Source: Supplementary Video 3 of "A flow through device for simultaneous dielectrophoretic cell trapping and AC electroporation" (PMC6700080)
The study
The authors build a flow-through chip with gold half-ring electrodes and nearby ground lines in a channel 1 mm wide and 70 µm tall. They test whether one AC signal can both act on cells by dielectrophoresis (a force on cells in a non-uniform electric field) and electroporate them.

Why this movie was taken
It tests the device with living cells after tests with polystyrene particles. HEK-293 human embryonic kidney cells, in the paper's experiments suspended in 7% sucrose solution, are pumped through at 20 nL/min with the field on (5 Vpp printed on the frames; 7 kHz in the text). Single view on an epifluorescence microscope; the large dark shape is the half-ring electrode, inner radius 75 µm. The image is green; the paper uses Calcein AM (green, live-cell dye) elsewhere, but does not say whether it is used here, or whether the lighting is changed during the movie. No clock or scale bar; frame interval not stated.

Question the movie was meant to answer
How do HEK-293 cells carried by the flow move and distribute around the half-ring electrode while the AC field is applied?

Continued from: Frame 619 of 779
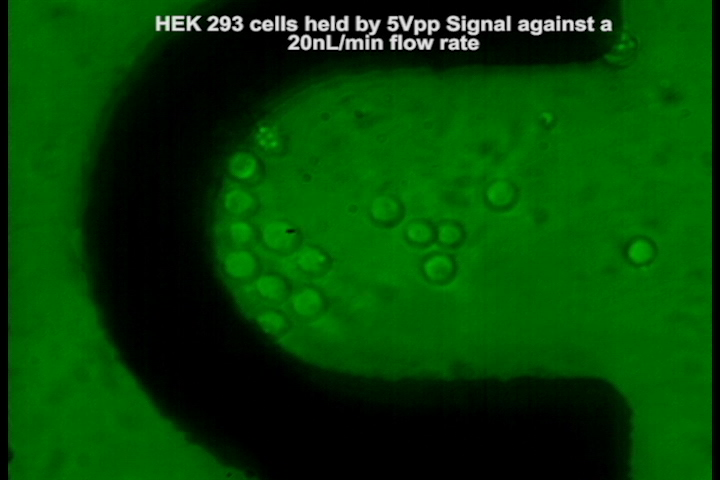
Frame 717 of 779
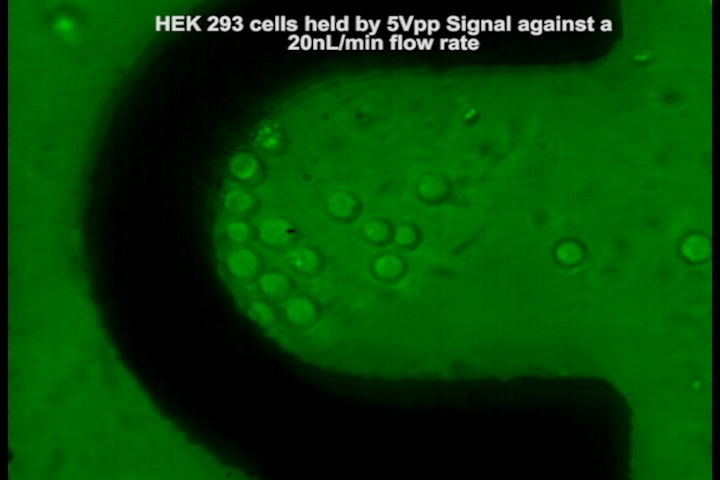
The half-ring keeps its cluster while its braking zone slows the next wave of HEK-293 cells. The four leading followers, including the near-touching pair, cover only about 20 to 24 µm, roughly a fifth to a quarter less than over the previous interval of equal length. Cells behind still make about 33 to 34 µm, and a speck about 37, so the flow has eased little. Repulsion from the electrode, perhaps reinforced by the cluster distorting field or flow, fits this spatial pattern.

Most cluster cells shift by 2 µm or less, but the one I described as braked against the arc still slides about 6 to 7 µm along it toward the midline, and its neighbour follows by about 5 µm. It was therefore settling rather than stuck.

The ringed cell at the arm tip disappears beneath the metal. A blurred body emerges downstream at about 1.2 µm per frame, too soon at that speed to be the same cell, and probably travels at another height. No tracked bay cell escapes, and intact outlines remain round.

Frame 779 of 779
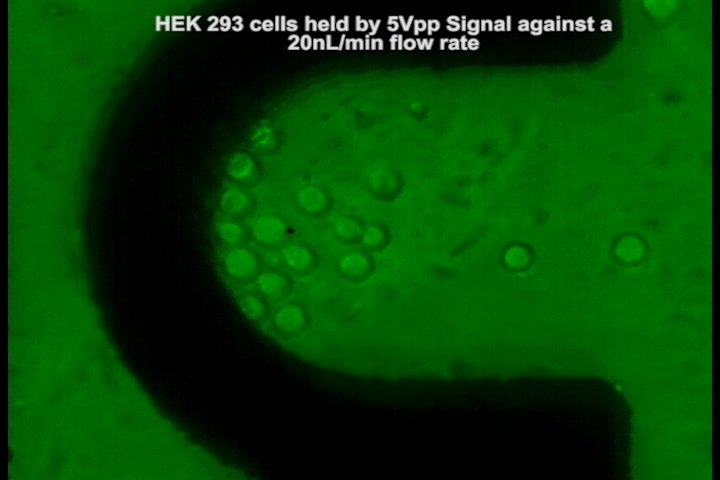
The HEK-293 trap is now being pushed harder by the flow, yet it keeps its catch. Everything moving in the bay speeds up, mostly late in the interval: the two rear cells cover about 25 and 32 µm, reaching roughly twice their starting pace, and a speck about 26 µm. Because the speck also accelerates, a rise in flow explains this better than weakening repulsion alone.

Several cluster cells yield by about 2 to 4 µm toward the metal, and two at the cluster's edge shift about 5 to 7 µm, one deeper under the arc's rim. A soft balance of drag against repulsion would reset closer to the electrode like this; firm adhesion would not. The near-touching pair and its two nearest companions advance only 13 to 17 µm, so braking persists.

By the end, nine round cells and the ragged body line the arc, with no tracked bay cell seen crossing it. Without a field-off comparison, wall friction's share remains unknown, and round outlines cannot exclude small membrane pores.

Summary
HEK-293 cells drift into the half-ring, where two forces probably compete. Drag carries them toward the closed arc, and negative dielectrophoresis, expected for intact cells at low frequency (PMC3980488), pushes them away from the strong field at the metal edge. Times are frame numbers, as no interval is given.

From frame 1 to about 23, all cells move downstream and none is held. The fluid eases by about a quarter up to 35, then changes less. By 35 to 49 the leading cell stalls beside the arc, then slides along it. By 161 three cells form a row there while others still advance; a fourth pauses, glides around them and joins by 319. From 319 to 619 the five cells that followed along the midline brake successively and pack behind and around the row. By 717 the next arrivals slow upstream. At 779, after flow appears to rise, nine round cells and the ragged body line the arc. Several have shifted toward the metal, and the four nearest followers are still advancing.

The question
The cells collect along the inside of the closed arc as a mobile, layered cluster, while upstream cells keep arriving. Frames 161 to 779 show this accumulation clearly: all four cells first in the bay and all five that followed along the midline are retained, with none seen crossing the metal. Some bodies disappear at an arm tip or emerge downstream; the metal hides their routes, so capture of everything in the channel is not shown.

The movie therefore answers where cells go, but only partly why. Local braking despite continuing flow (161, 521, 717) and soft rearrangement (215, 319, 779) favour repulsion over adhesion. In the study's bead video, a bead held by a similar electrode at 1 MHz is released when flow rises slightly, which supports a balance of forces there. Here, without a field-off comparison or depth information, wall friction, settling into slower fluid and crowding remain possible contributors. Field-driven fluid flow below 10 kHz is another, since it can mimic dielectrophoretic trapping around insulating constrictions (PMC8581963).

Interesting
First, intact cells stand out brightly at frame 1, but cells in the file lose about half their glow above background by 161. A lamp or focus change alone does not fit: a newcomer fades after entering (69 to 161), and bodies emerging from behind the metal (193, 703) are about twice as bright as bay cells. Cells beside the arc fade no more than the file, and cells outside the trap also fade in the study's calcein video. Bleaching, with the metal shading some cells, is therefore likelier (moderate confidence), though dye leakage through pores could add to it. Fixed exposure, propidium iodide and a field-off control would test it.

Second, the ragged body slows and lodges beside intact cells by 521 to 779. A leaky cell should feel little of this force (PMC3980488), so it may keep enough insulating membrane to be repelled, or be a clump resting on a wall (low confidence). Viability dyes, deliberately permeabilized cells and a frequency sweep would separate these.

Third, trapped cells repack rather than stick: one moves outward as neighbours converge (161 to 319). Upstream, two cells travel as a near-touching pair at constant spacing (521 to 779). Mobility is fairly certain, but field-induced interaction between cells is a guess. Toggling the field while tracking cells in three dimensions would test it.

